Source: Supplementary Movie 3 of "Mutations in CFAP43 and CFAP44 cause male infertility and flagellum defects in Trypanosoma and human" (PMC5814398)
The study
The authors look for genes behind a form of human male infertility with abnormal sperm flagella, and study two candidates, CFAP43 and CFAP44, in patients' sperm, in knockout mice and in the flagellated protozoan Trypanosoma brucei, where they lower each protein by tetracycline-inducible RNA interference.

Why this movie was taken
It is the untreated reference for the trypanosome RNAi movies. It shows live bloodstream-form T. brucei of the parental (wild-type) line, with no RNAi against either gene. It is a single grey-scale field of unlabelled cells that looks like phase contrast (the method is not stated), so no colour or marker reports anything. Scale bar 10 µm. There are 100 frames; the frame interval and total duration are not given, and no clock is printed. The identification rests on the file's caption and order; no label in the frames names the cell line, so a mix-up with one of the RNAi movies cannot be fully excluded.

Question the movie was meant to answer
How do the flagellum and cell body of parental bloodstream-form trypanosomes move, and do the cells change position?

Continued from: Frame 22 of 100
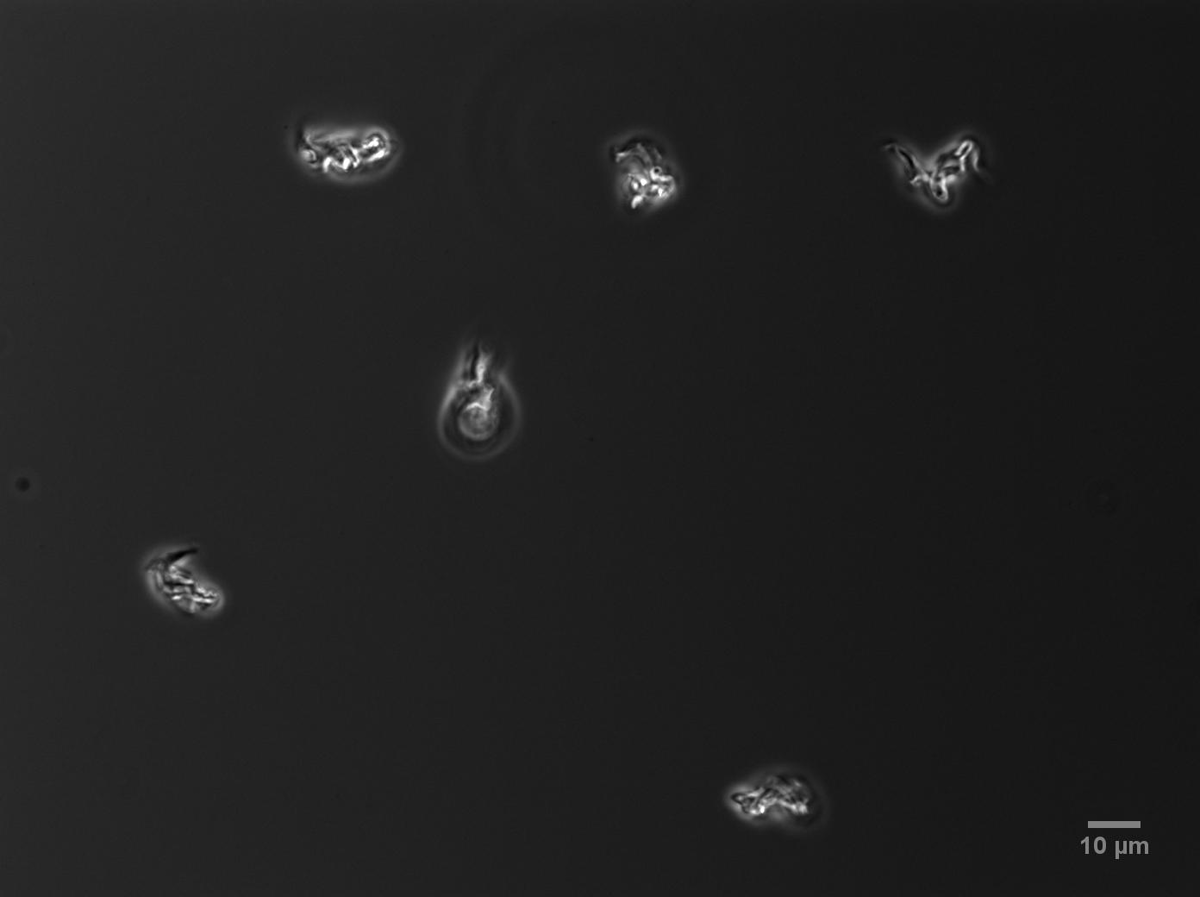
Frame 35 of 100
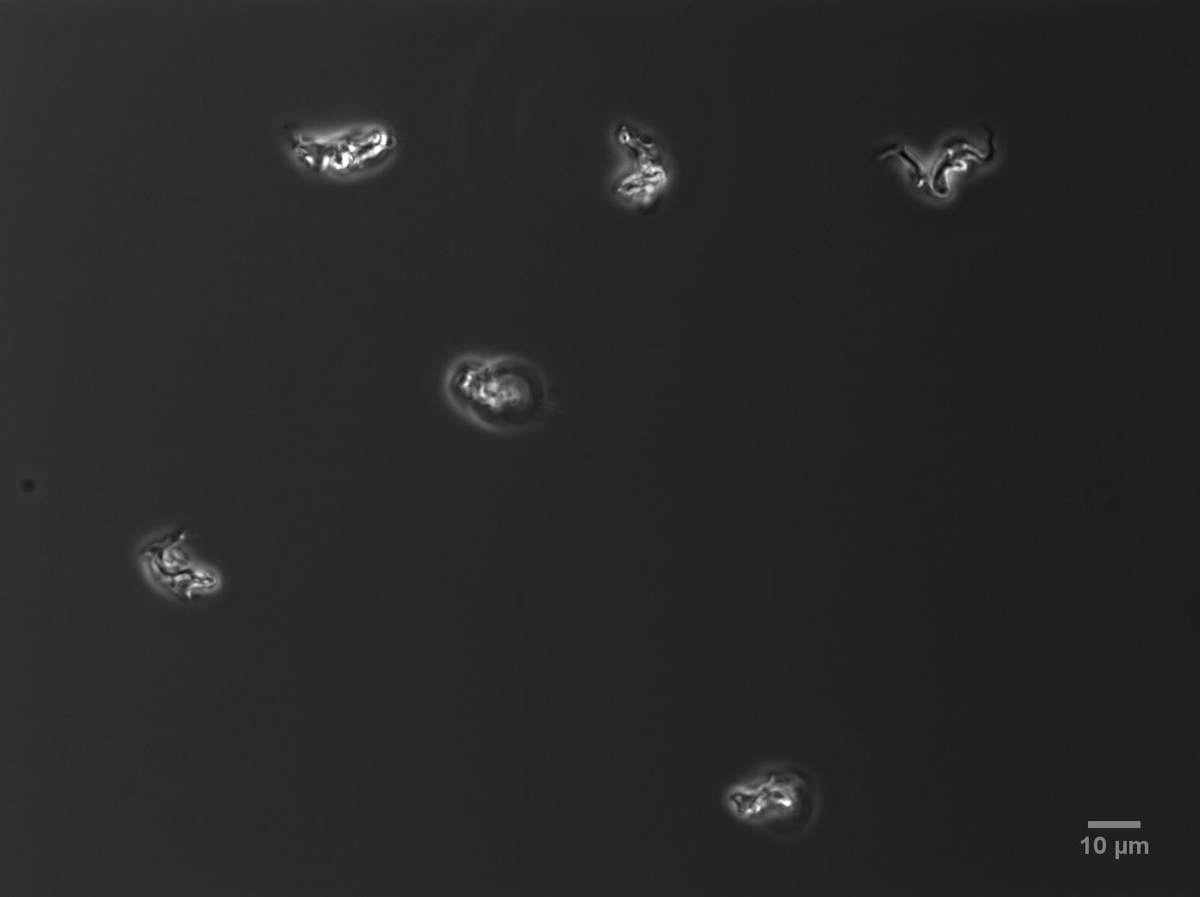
The central cell probably swings through a nearly end-on position and leans over in a new direction, as torque from its beating flagellum turns the body without carrying it far. Its neck shortens into a ringed disc, then a sharper end emerges on another side, about 70° from where the neck pointed, while the rounded end stays blurred. This corrects my end-over-end reading: a full flip should exchange which end is in focus, whereas a wobble or precession fits better. The centre moves about 3 µm, and passive turning is still possible.

The lower-left cell folds its thin end inward, raises it and folds it again, so that flexible end is probably driven by a recurrent flagellar beat. Sampling is too sparse to give its frequency. This cell also advances about 3 µm in a nearly straight line, roughly toward the thin end, which fits slow flagellum-first swimming, though drift could contribute.

The V-shaped cell works one arm through loops, an outstretched pose and an upright hook, while its central fold now lies about 4 µm from where it started, which argues against lasting adhesion and leaves joined daughters possible. The upper-middle cell unfolds into a two-lobed curve. No cell swims away quickly, and wave direction remains unresolved.

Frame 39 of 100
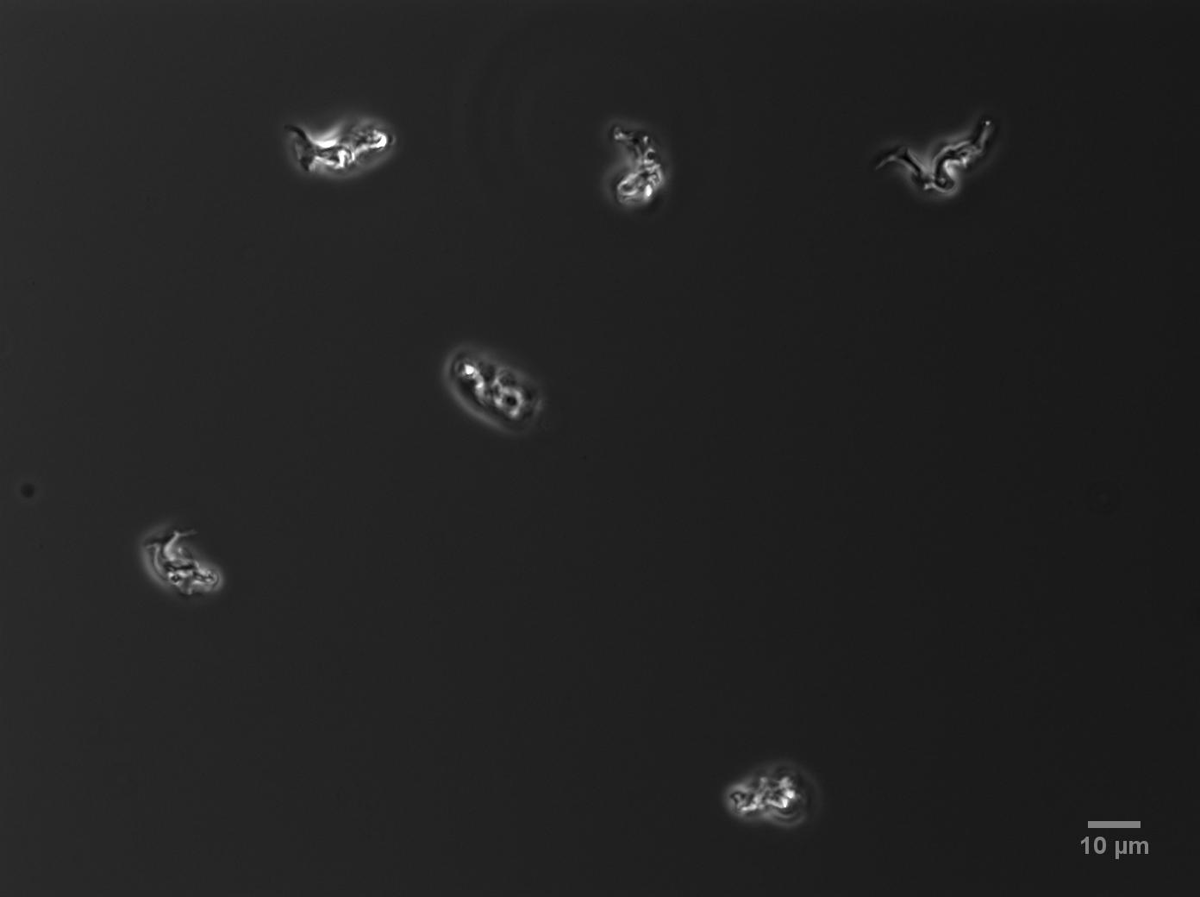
The central cell is tipping back toward lying flat, probably as flagellar torque swings its deeper end through the focal plane. Its sharp end stays in place over these frames, while the rounded, ringed end resolves into a narrow body with small looped contours. The ends do not exchange focus, which supports tilt or wobble over end-over-end turning. The blurred disc was therefore probably the out-of-focus end of an elongated, folded cell, although passive settling could also bring it level.

The upper-left cell bends at one end: its outline dents inward and a fine dark process rises there, while the opposite end barely changes. The dent persists for about three frames, so this bend is held or keeps recurring between frames. This local activity probably marks the flexible anterior end.

The V-shaped cell straightens its upright hook into an extended arm around a fold that shifts about 1 µm, and the lower-left cell reopens its C. Both cells move only about 1 µm here, but by small steps the same way: each is now about 5 µm from its starting place. Wave direction remains unresolved.

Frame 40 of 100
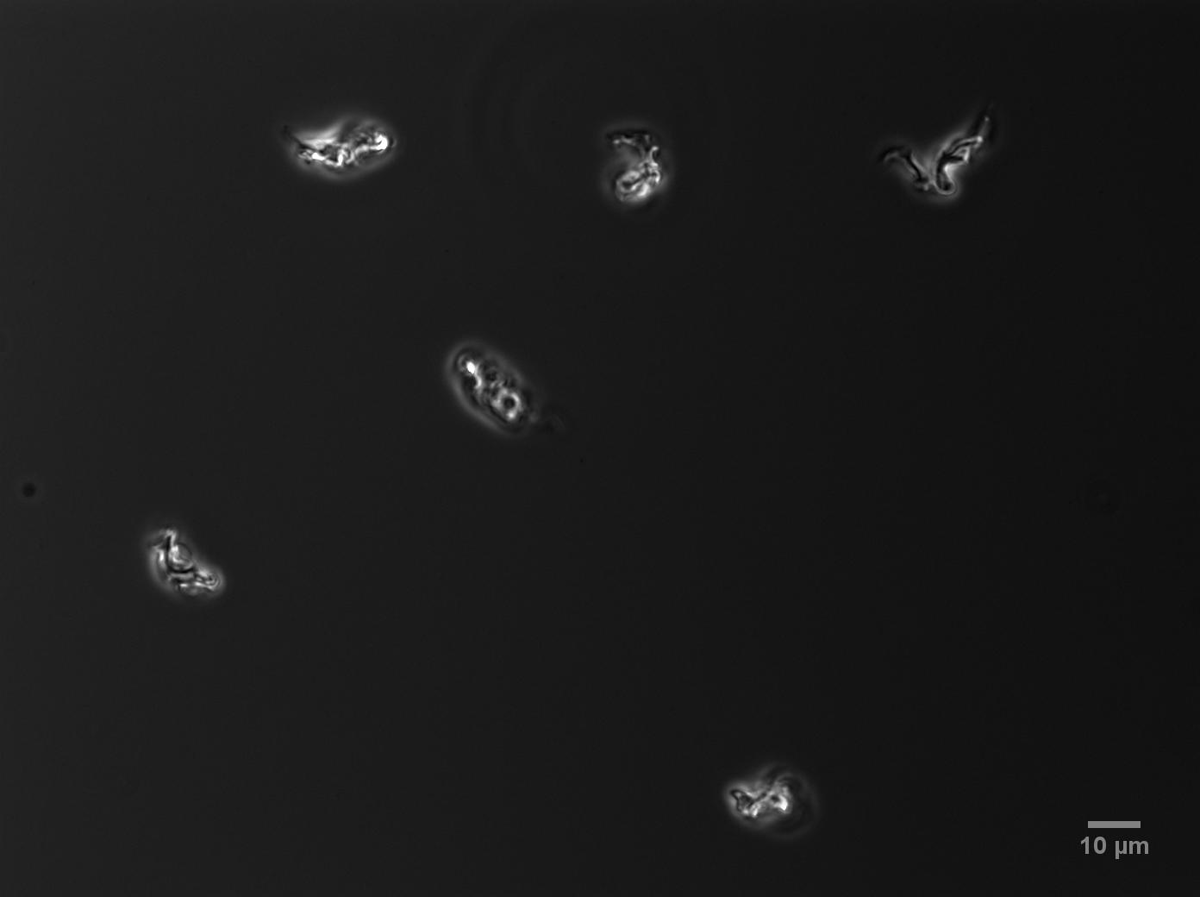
The flagella bend the thin ends of these cells within one frame, while the thicker bodies barely respond, as expected when a slender tip meets less viscous drag than the body. The lower-left cell shows this best: its thin end reached outward and is now drawn into a short, tight hook. A separate thin-walled loop about 3–4 µm across stands clear in the hollow of the C, where it was faint one frame ago. Because hook and loop are visible together, the loop is not that thin end curled up; it is probably a second slender process, such as another flagellum arching out of the body, or a flattened edge of the cell.

The central cell keeps its looped contours and turns only a few degrees, so its tipping has slowed. A faint process now projects about 5 µm from its looped end, probably a free flagellar tip beating out of focus; I cannot tell whether it is the one seen earlier.

The upper-middle cell swings its tip sideways, and the V-shaped cell hooks one arm around a nearly unmoved central fold. No cell visibly travels in this one frame, and wave direction remains unresolved.

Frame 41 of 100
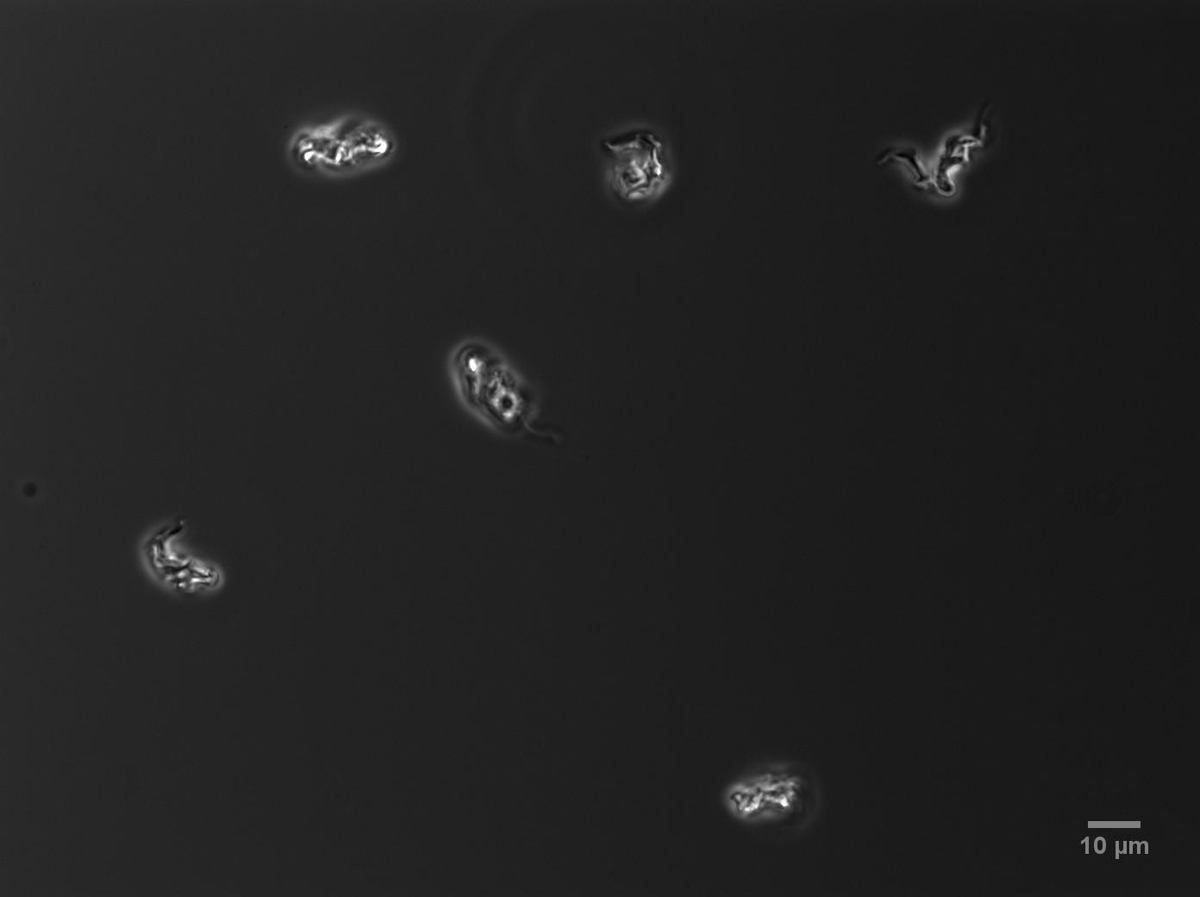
The central cell's fine process is probably a free flagellar tip. It now comes into focus as an even, very thin thread about 7 µm long, with a gentle S-bend, joined to the ringed end of the body. Uniform thinness fits a bare flagellum better than a tapered posterior end, so the ringed end is probably anterior. Two opposite curves along the thread suggest a bending wave, though hydrodynamic drag on a flexible tip could also bend it. The body keeps its internal loops and orientation, so it was probably the tip, rather than the whole cell, that moved into focus.

The lower-left cell straightens its hooked thin end and points it outward again, and the thin loop in its hollow is no longer seen, so both bends were brief. The upper-left cell loses its projecting process, probably folded against the body or out of focus, and the bottom cell closes from a bent shape into a compact oval. The V-shaped cell changes mainly at its tips. No cell travels in this single frame, and wave direction remains unresolved.

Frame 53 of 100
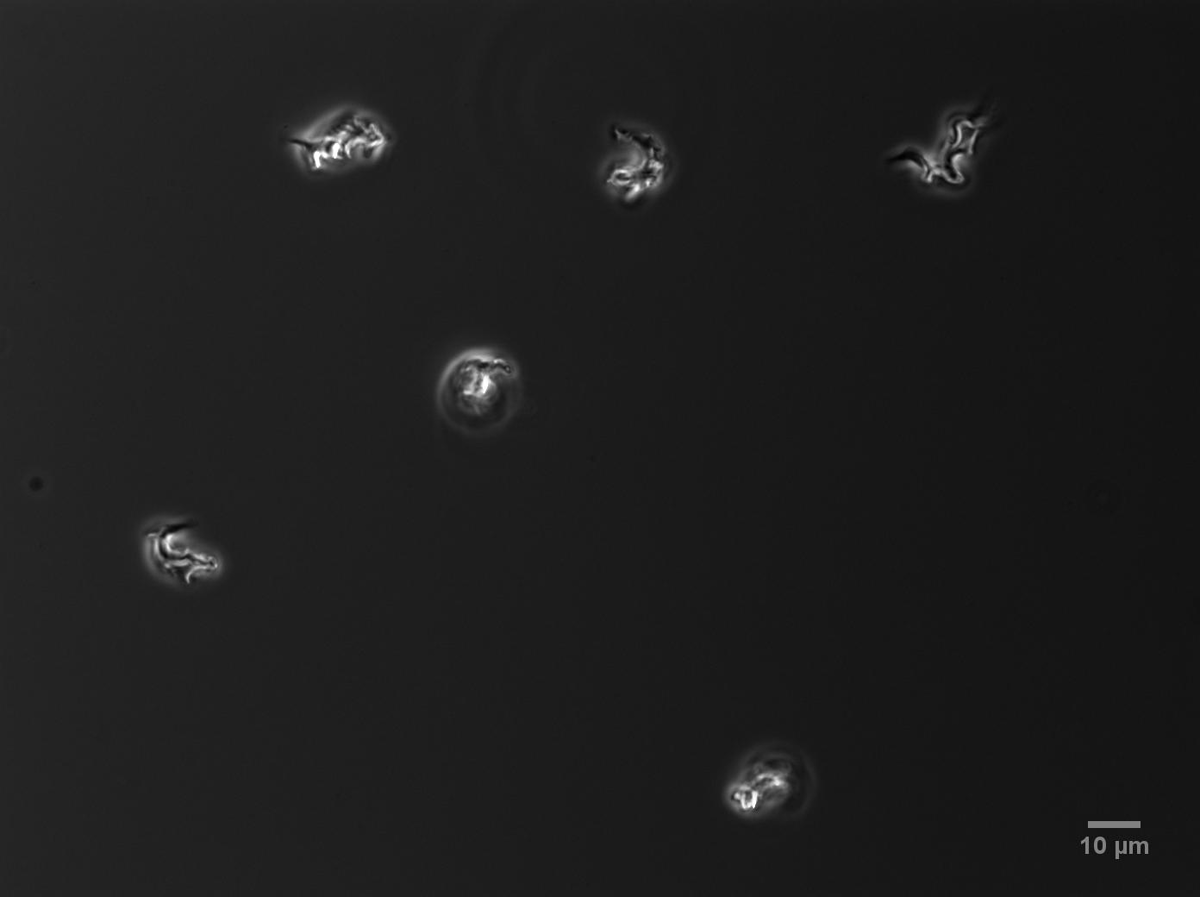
The central cell is tipping from nearly flat to nearly end-on, probably as its beating flagellum turns the body without carrying it far. Its thread swings and hooks back while the long axis rotates roughly 40°; for a few frames a second faint process stands beside it at the looped end, again suggesting two flagella there. That end then blurs, the narrow end sharpens, and the body foreshortens into a disc. The narrow end was also the focused one before the cell levelled, so this is a tilt back and forth through level, not a flip. A thick, tapered dark process appears at the narrow end, either the posterior end or a flagellum on a joined daughter.

The upper-left cell reshapes its blunt end, which had stayed compact: it opens into short arms and the body begins to arch the opposite way, so both ends are now mobile. The lower-left cell repeatedly raises and refolds its thin end while advancing about 2 µm, to about 8 µm from its start. The bottom cell's far end blurs, probably by tilting. The V-shaped cell reshapes its forked arm around a fold that shifts about 2 µm. Wave direction remains unresolved.

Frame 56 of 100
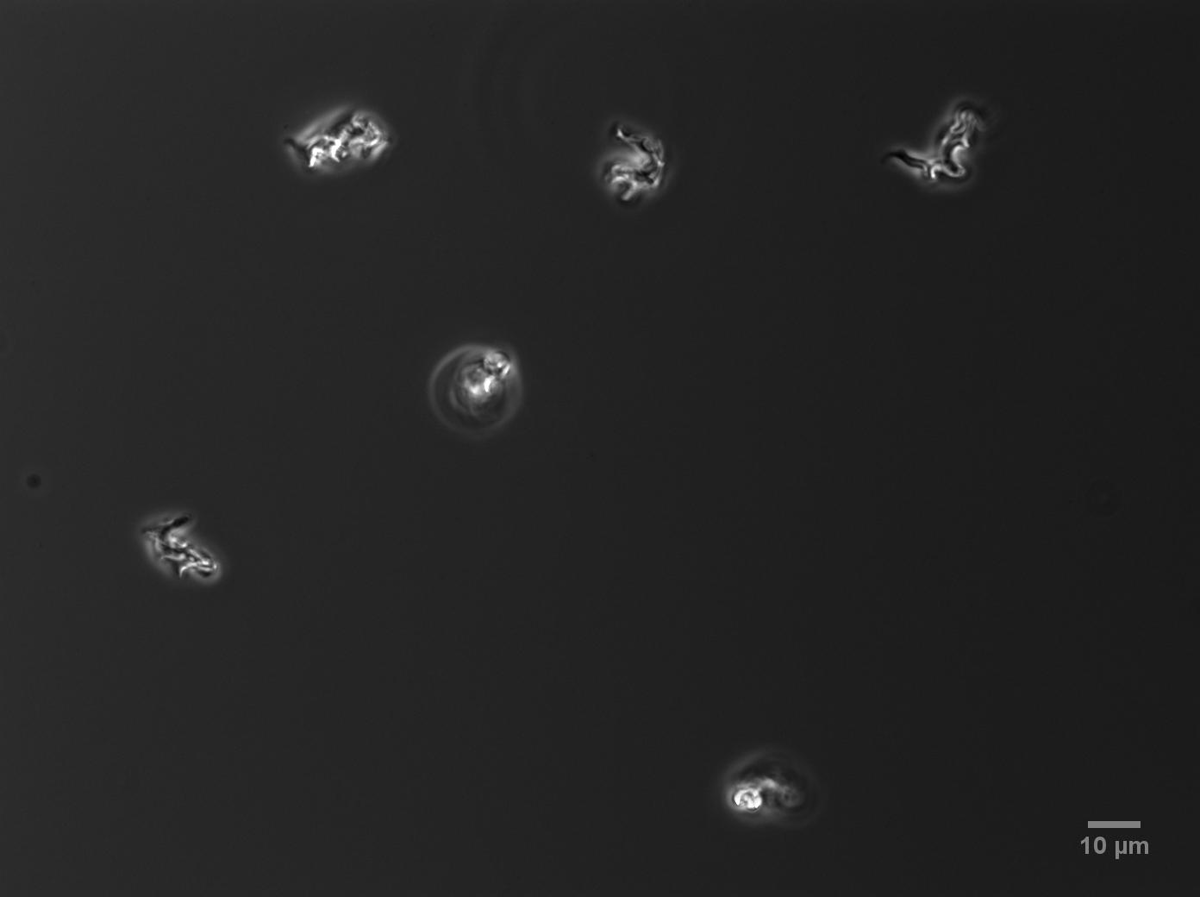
The bottom cell is probably pivoting steeply out of the focal plane, as its beating flagellum swings one end while the other stays near its place. The near end sharpens from a folded outline into a small bright ring, while the far end fades and the body between them arches. Brief attachment of the near end to the glass could produce the same pivot. The central cell tips further too: its halo widens to about 17 µm, and its in-focus process reaches outward, then folds within two frames into a compact knob. That folding is probably a flagellar bend, though tilt may add to it.

The lower-left cell lifts its thin end, closes into a spindle and projects the end again, one more fold-and-release. The V-shaped cell closes its fork into a narrow loop that persists for three frames, favouring a folded stretch of body over a second flagellum there, without excluding it. No cell travels, and wave direction remains unresolved.

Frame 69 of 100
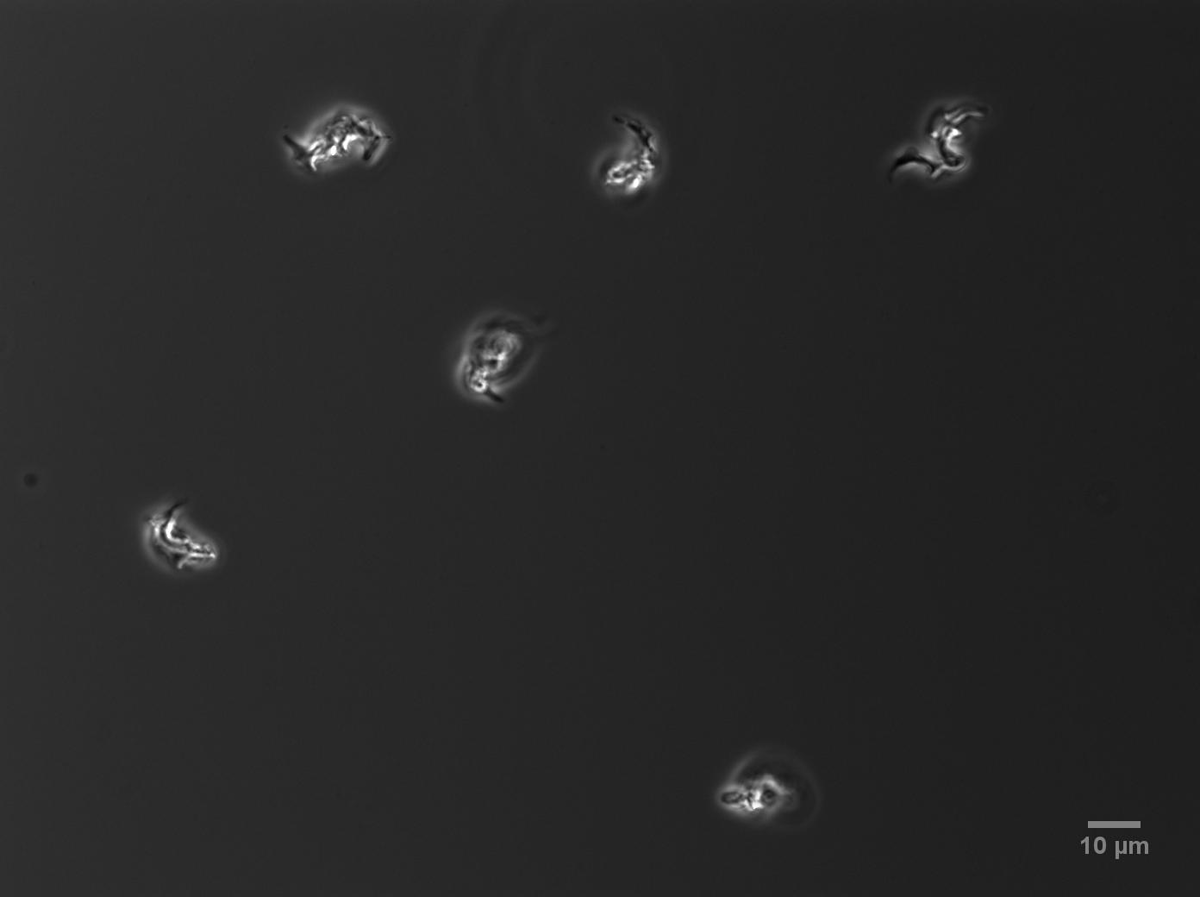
The central cell is precessing rather than flipping, probably because torque from its flagellum swings a steeply tilted body through an end-on pose. Its focused end first pushes out a dark process, then crosses the halo, which contracts to near-concentric rings, and settles on the opposite side as the body leans down and resolves into an elongated, folded shape. The same end seems to stay in focus throughout. The outline's centre shifts about 6 µm, more than before, but a pivot of this kind could produce most of that without swimming. It ends with a dark process at the focused end and a faint one at the other, so flagella on joined daughters remain possible.

The upper-middle cell folds compactly, then extends one thin end as an arc for several frames. The lower-left cell closes and reopens its C while advancing another 2 µm on the same straight course, to about 10 µm from its start; so steady a track suggests slow swimming or drift. The V-shaped cell unfolds its loop into an outward tip, again favouring folded body over fork, and its fold shifts about 1.5 µm as the whole V turns. The bottom cell's arch partly flattens about its near-stationary end. Wave direction remains unresolved.

